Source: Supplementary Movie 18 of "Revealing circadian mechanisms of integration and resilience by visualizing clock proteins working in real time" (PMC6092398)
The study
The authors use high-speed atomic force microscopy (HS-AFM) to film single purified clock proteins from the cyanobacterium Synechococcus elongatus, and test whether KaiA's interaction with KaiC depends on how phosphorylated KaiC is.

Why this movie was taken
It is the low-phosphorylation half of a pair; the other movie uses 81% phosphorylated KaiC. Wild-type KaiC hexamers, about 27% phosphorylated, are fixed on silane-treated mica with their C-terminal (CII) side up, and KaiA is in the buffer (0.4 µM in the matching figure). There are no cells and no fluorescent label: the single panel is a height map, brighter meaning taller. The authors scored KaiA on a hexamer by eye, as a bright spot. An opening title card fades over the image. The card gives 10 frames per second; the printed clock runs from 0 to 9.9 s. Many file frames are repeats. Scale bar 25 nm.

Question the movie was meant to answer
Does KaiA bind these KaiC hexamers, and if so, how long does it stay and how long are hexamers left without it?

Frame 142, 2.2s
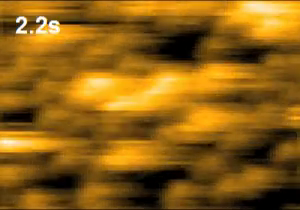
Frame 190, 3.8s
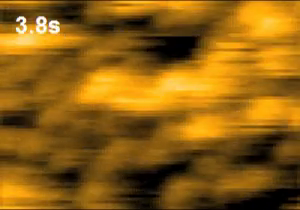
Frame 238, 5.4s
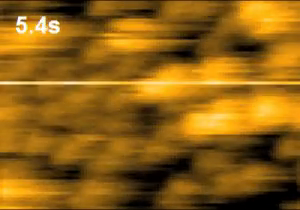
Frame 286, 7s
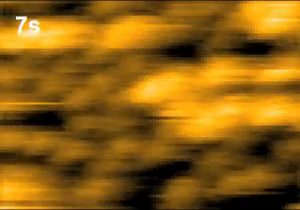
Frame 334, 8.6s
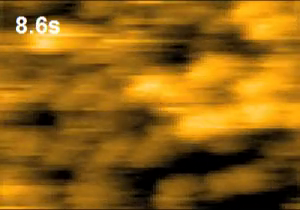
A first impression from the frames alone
Raised sites accumulate next to each other along hexamer rows and end as one connected, ring-like cluster. Seen: the lower raised row starts as one spot at 1.5-1.7 s, gains a right-hand neighbour from about 3.0 s and is a continuous band with several peaks by 4.6-4.9 s. The upper row runs parallel to it. The two are bridged at 6.1-6.3 s, and by 8.1 s raised height surrounds one lower patch that stays lower to 9.9 s. The left half loses long-lived spots over the same period. Independent binding should scatter arrivals over plain hexamers; here many appear beside occupied ones. Inference: KaiA, a dimer with two tail-binding sites, could bridge or be passed to adjacent hexamers, or neighbours could be favoured through local rebinding. The simplest alternative is that KaiC itself is lifted or crowded there. One field cannot separate these.

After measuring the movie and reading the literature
Bright patch is real; recruitment not shown
In one film of a packed layer of the clock protein KaiC, tall spots thought to be bound KaiA end up as one connected patch, more clustered than a simple chance model gives, but only 2 of 7 new spots landed beside occupied ones, so there is no sign that neighbours recruit each other and the cause is unknown.

KaiC hexamers lie packed on mica, and KaiA is expected to show as extra height on single hexamers. The first reader saw such spots gather into a ring-like patch and suggested that occupied hexamers favour their neighbours.

Two tests come first. The claim needs arrivals to prefer occupied neighbours; they did not. With a fixed rule, 2 of 7 whole-hexamer arrivals touched raised area at one threshold (3.8 expected) and 3 of 6 at another (4.1 expected). A peak-based count gave 1 of 11. My own first account, random binding of uneven length plus blur, also failed: it reached the observed concentration in 0 of 519 or 12 of 1062 simulated fields, depending on how neighbouring heights combine.

The patch itself is real. Sites switch in two-level steps at 1.5, 3.1-3.4, 6.1 and 7.9 s. From 6.4 s both rows are joined in 9 of 9 sampled scans at three thresholds, and the largest patch goes from about 0.3 to 0.65 of all raised area. Total raised area changes little while the left half empties. The ring is seldom closed. Lone spots already cover 1.4-1.7 hexamer cells, so blur helps the joining.

What causes the patch is untested. A fixed local property, longer-holding hexamers or raised KaiC, fits best: it clusters spots without an arrival preference. Hand-picked sites last a pooled 7.9 s per departure against the published 1.12 s; KaiC-AA shows that dwells beyond 30 s occur. Dark gaps widened meanwhile, which keeps disturbed KaiC open. Tail-less KaiC lacks raised patches, which favours KaiA as the spots, but there is no KaiA-free layer movie. A field chosen for its looks may also simply be lucky.

Evidence for recruitment is the clustering, a looser event count (20 of 26 against 13.7, p = 0.008, inflated by moving blob edges) and an excess of bright pairs in Movie 16 (p = 0.02). Against it, besides arrivals, unbinding was no slower beside neighbours in 4 of 4 movies. The arrival test is weak: strong preference is unlikely, mild preference is open. The fixed rule drops two touching events at 2.0 and 3.4-3.8 s.

The paper reports dwell times only; adjacent patches are visible in its figures but not discussed in what I read. Mass spectrometry finds mainly one KaiA dimer per hexamer. What remains new is small: one field with unexplained clustering.

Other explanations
1. Independent binding, blur and a lucky, selected field (about 30%). For: arrivals at or below chance, 2 of 7 and 3 of 6, 1 of 11 by peaks; no excess of arrivals in 3 other movies. Against: simulated end share, 0-2.4%.

2. Neighbour recruitment, hand-over or KaiA bridging (about 12%). For: the end-state clustering. A five-fold recruitment model reached the end share in 3 of 9 accepted additive runs, 0 of 10 in the other rendering; too few runs to weigh. Unfiltered onset events touched raised area in 20 of 26 (expected 13.7, p = 0.008) and 17 of 22 (expected 13.4, p = 0.07), but these include boundary movement of old blobs. Against: filtered arrivals; if preference were three-fold, as few as 2 of 7 would occur with probability 0.008, or 3 of 6 with 0.035. Departures were not slower beside occupied sites: 2 in 17.6 s against 9 in 65.4 s here, and no effect in Movies 2, 17, 16.
Limit: as a test for excess it is weak (power 0-0.15 at three-fold, 0-0.53 at ten-fold), so a mild preference is not excluded.

3. Tip-moved or stacked material, as a process during the movie (about 13%). For: dark area rose from 0.11 to 0.18 of field, trough below the band from 0.29 to a peak of 0.43. Against: reversible two-level steps; raised/base ratio 1.98, as for spots in Movies 17 (1.77) and 2 (2.08), display scales permitting; tail-less KaiC with KaiA has 0-1.7% raised pixels and no patch.

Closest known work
Nearest opened: PMC6092398 (source): same spots, dwell times only. What is left: a measured redistribution into one patch in one field, and a neighbour test that found no preference.

PMC6549140 (opened, passages): native mass spectrometry finds mainly 2 KaiA per KaiC hexamer, that is one KaiA dimer, even with excess KaiA. It gives no support to bridging, but it is in solution and does not test packed layers.

Abstracts only, not opened: PMC6769508 (cooperative KaiB binding within a hexamer; different protein and scale); PMC3161067 (Kai structural models; no layer kinetics); PMC4337605 (HS-AFM of cofilin clusters on actin; clusters with a measured structural change spreading to neighbours, which is not seen here).

Five searches found no report on KaiA neighbour effects between KaiC hexamers.

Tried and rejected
- Random uneven dwell plus blur as a full explanation: reproduces the end share in 0 of 519 or 12 of 1062 runs; demoted.
- First simulations, not conditioned on the clustered start: same direction; superseded by a check.
- Raw onset events as arrivals: apparent excess (p = 0.008 and 0.07), dominated by boundary movement.
- My earlier hand count, about 4 of 9 against 4.7, replaced by a fixed rule: at least 0.9 hexamer cell and centroid at least 2.5 nm from old raised area. The rule drops the 3.4-3.8 s lower-row event and the 2.0 s left event, both of which touch; the rule thus leans against recruitment.
- Ring topology: not stable.
- Lattice by autocorrelation: only a central peak.
- Drift (6-10 px over the movie): too slow to make the steps.
- Scan-direction smear: real, edge slope 2.6 left and 1.7 right.
- Neighbour-dependent unbinding: not found in 4 of 4 movies.

